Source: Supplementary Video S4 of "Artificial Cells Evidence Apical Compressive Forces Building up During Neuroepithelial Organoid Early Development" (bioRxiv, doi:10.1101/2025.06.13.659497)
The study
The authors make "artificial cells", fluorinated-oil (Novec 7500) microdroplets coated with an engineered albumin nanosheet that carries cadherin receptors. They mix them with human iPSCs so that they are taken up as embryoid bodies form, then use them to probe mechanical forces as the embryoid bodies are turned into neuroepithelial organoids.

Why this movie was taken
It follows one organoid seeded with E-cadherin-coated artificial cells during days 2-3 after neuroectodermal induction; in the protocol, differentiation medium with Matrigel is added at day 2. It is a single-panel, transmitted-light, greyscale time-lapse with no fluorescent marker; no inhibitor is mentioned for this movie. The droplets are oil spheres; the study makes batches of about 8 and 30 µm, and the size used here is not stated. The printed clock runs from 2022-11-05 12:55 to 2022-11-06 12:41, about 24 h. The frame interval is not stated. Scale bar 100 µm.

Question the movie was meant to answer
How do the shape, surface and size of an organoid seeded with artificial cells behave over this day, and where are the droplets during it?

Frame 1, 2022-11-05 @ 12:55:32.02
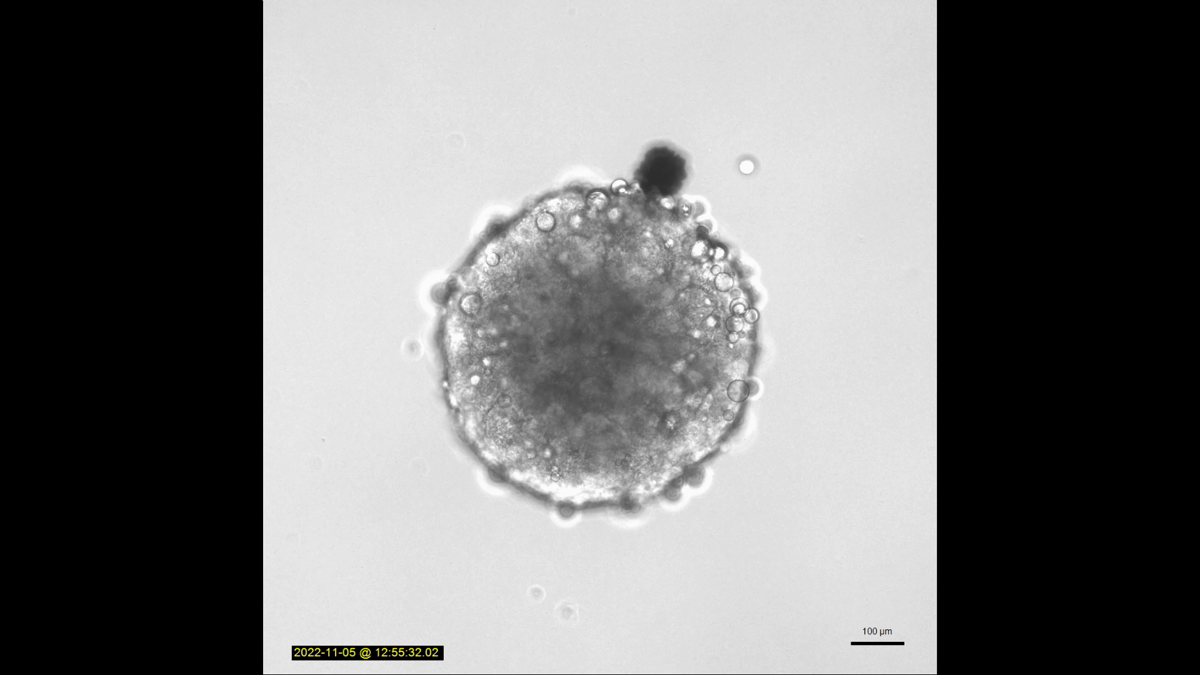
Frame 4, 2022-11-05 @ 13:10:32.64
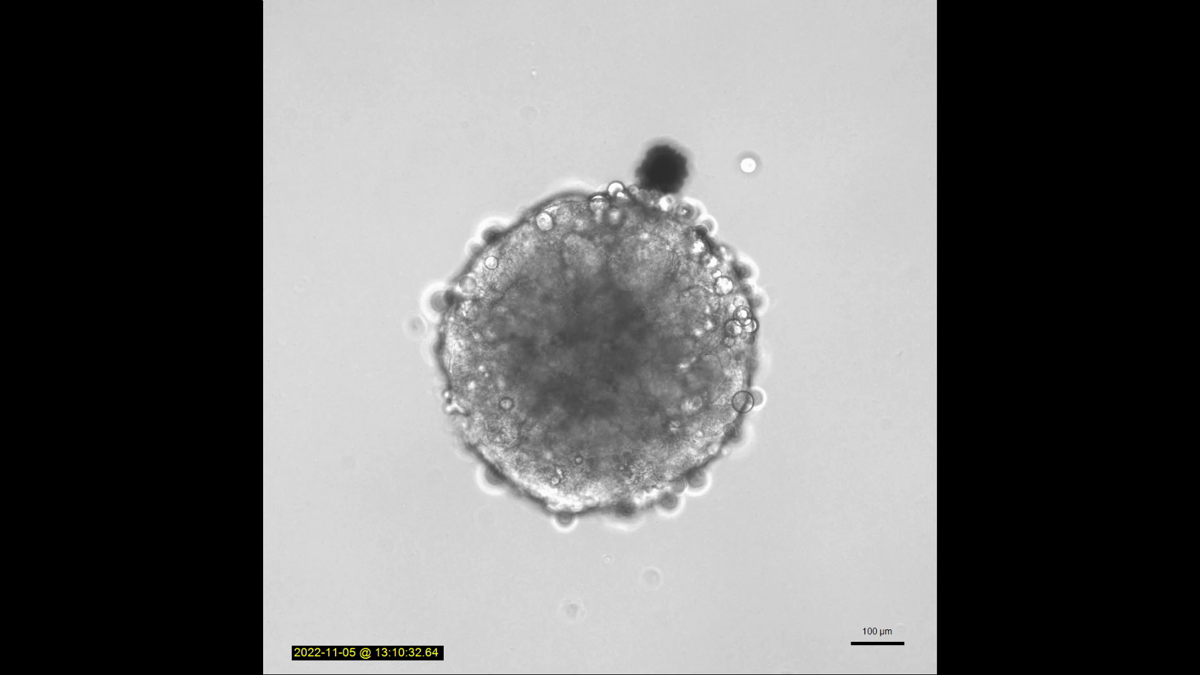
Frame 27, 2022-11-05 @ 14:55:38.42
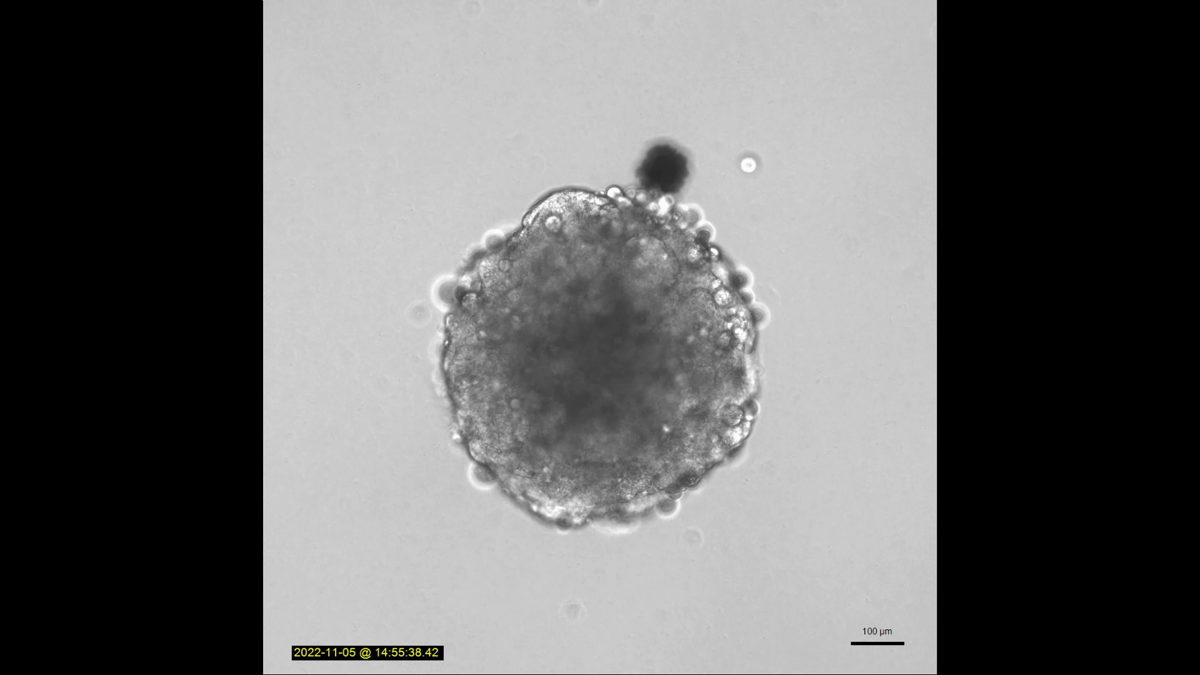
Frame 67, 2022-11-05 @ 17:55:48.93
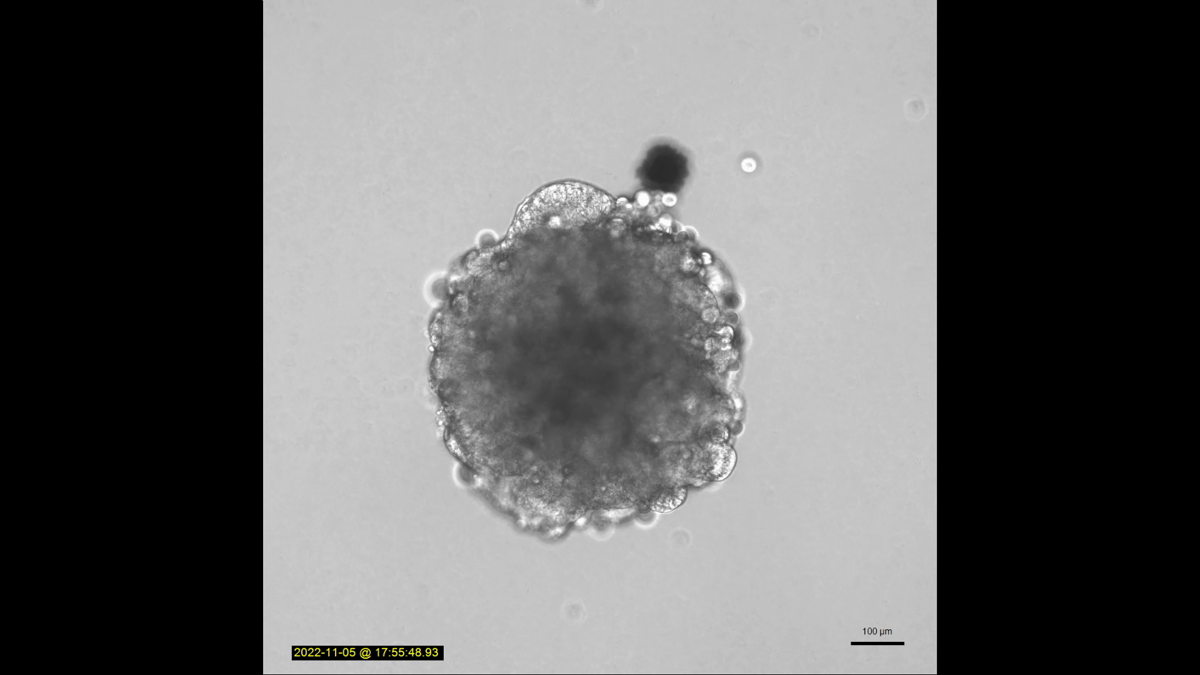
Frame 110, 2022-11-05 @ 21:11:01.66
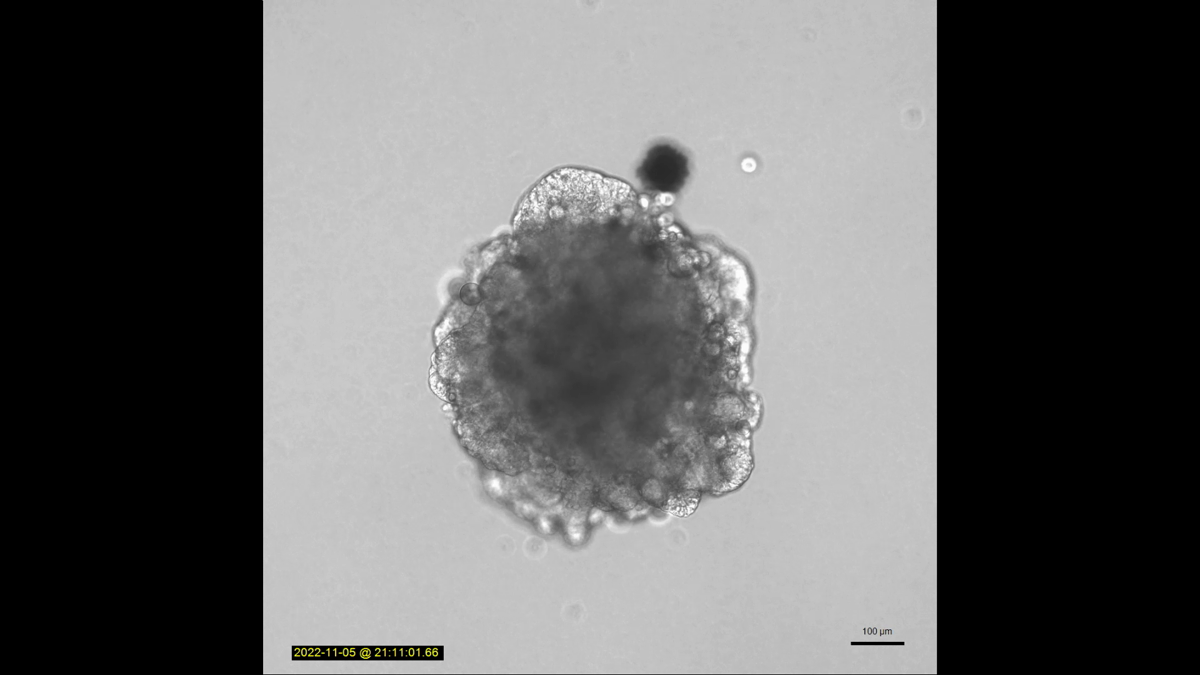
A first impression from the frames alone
Droplets may set where clefts form, rather than simply being left behind. Seen: a droplet of about 35-40 µm lies near the margin before the first lobe exists. The lobe then rises beside it (by frame 18), and the droplet stays at the notch to the end. On the lower flank, a large marginal droplet sits at the notch between two emerging buds (about frames 63-99). The bright droplet cluster near the clump lies in the gap between the two largest lobes. The notes treat droplets as passive markers that the margin outgrows. Inference: an E-cadherin-coated sphere held by several cells could pin the surface or interrupt the epithelial sheet, so tissue bulges on either side. Established: cells can bind a cadherin-presenting surface. Alternatives are chance, given so many peripheral droplets, or droplets passively collecting in clefts that formed for other reasons.

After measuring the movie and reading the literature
One cleft droplet arrived after its lobe rose
In one budding brain-tissue organoid, the oil droplet said to mark where the first cleft began reached that cleft about 15 hours after the lobe started to rise; of the four droplets or clusters examined, two did sit at their gap from the start, so this single movie neither shows nor rules out that some droplets help place clefts.

Cause cannot be tested here: there is one seeded organoid, no bare-droplet movie and no 3D stack. What can be tested is timing and position.

I examined four items in that organoid. Two fit the first reader: a rim droplet stays between two lower buds, and a droplet cluster stays between the two largest lobes, beside a dark clump that could hold the gap itself. Two do not. The droplet of the first lobe starts 72 um from the notch, is about 100 um from it at frames 60-100 while seen under the lobe base, and comes within about 50 um near frame 212, some 15 h after the lobe began to rise. Its changing sharpness suggests a change of depth or focus. The large lower droplet moves from 28 to over 120 um inside the outline, with uncertain identity across frames 103-120; this fits neither pinning nor collection in a cleft.

Around the margin, notches are no nearer to early droplets than chance at frames 87 and 100. Against my reading, they are nearer at frames 110 and 139 (p 0.05-0.14, 4 of 12 tests; one drift-allowed test gave 0.00), and bud apexes lie farther from droplets at 126 and 151 (p 0.01-0.06). These tests are uncorrected and share data, my droplet list was unblinded, and the other 11 drift-allowed notch tests gave 0.22-0.87. Planted links of 4 degrees were found in 97 % of runs, of 8 degrees in 67 %, so a modest bias would often be missed. A droplet on a bud apex and notches far from listed droplets are counter-cases.

Clefts form in both droplet-free movies, and Matrigel-driven budding without particles is published. So droplets are not needed for clefts.

The source paper reports large droplets and silica spheres between rosettes and attributes this to expulsion; rosette number and area match native-BSA controls, which take up almost no droplets (Figs 4D, 5). That speaks against a general effect on budding, not against a shift of individual clefts. I opened Figs 4-7, not Figs 1-3 or the S7-S9 images.

I favour independent budding with droplets carried by the tissue, about 75 %. Only one of four items is seen arriving late, and the force that moved it is inferred. Cleft placement by droplets is not supported by this movie but stays possible at about 10 %. What is new beyond the paper is the timing of one droplet.

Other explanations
1. Droplets pin the surface and set clefts (first reader), about 0.1. For: C and the cluster (2 of 4); notch association at frames 110 and 139, apex avoidance at 126 and 151. Against: A and B (2 of 4); no association at frames 87 and 100, when buds are new; clefts in 2 of 2 droplet-free movies; unchanged rosette count and area. Needed test, coated versus bare droplets placed singly with 3D positions, cannot be run here.
2. Chance pairing, about 0.5 as a contributor. For: 19 droplets in the first list, expected nearest distance 8.5 deg. Against: C and the cluster persist.
3. The dark clump holds the gap between the two largest lobes, about 0.25 for that gap alone. Not separable from the cluster here.
4. Projection: A lies at another depth than the notch early on, about 0.5, compatible with the best explanation. For: changing sharpness. No z-stack to test it.

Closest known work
Nearest opened: the source preprint 10.1101/2025.06.13.659497 (in part; no PMC id). Same droplets and movie; reports droplets between rosettes, attributed to expulsion, and unchanged rosette count and area. Left as new: only the timing of one droplet (A) against its notch, in one organoid.
PMC10646563 (opened, passages): Matrigel causes neuroepithelial budding without droplets; later days, no inclusions.
PMC10776236 (opened, passages): Matrigel supports budding; no inclusions.
PMC3836695 (not opened, abstract): salivary gland cleft model; no foreign particles.
PMC4264692 (not opened, abstract): RGD beads in embryoid bodies; cleft placement not mentioned.
Searches 29-33, 38, 39 returned no paper on particles placing organoid clefts.

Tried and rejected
Margin kymograph gave no output (second panel of a check also missing). First rotation test kept the clump arc in the droplet list but not the notch list; redone in a check. Early notch positions near the halo at x about 495 are approximate. Notch density against S1 and S2 rejected. The earlier title of this report, that droplets drift into clefts, is withdrawn: only 1 of 4 items was seen to do so. The late notch and apex signals (frames 110-151) are not promoted, but they go against my reading and are listed.

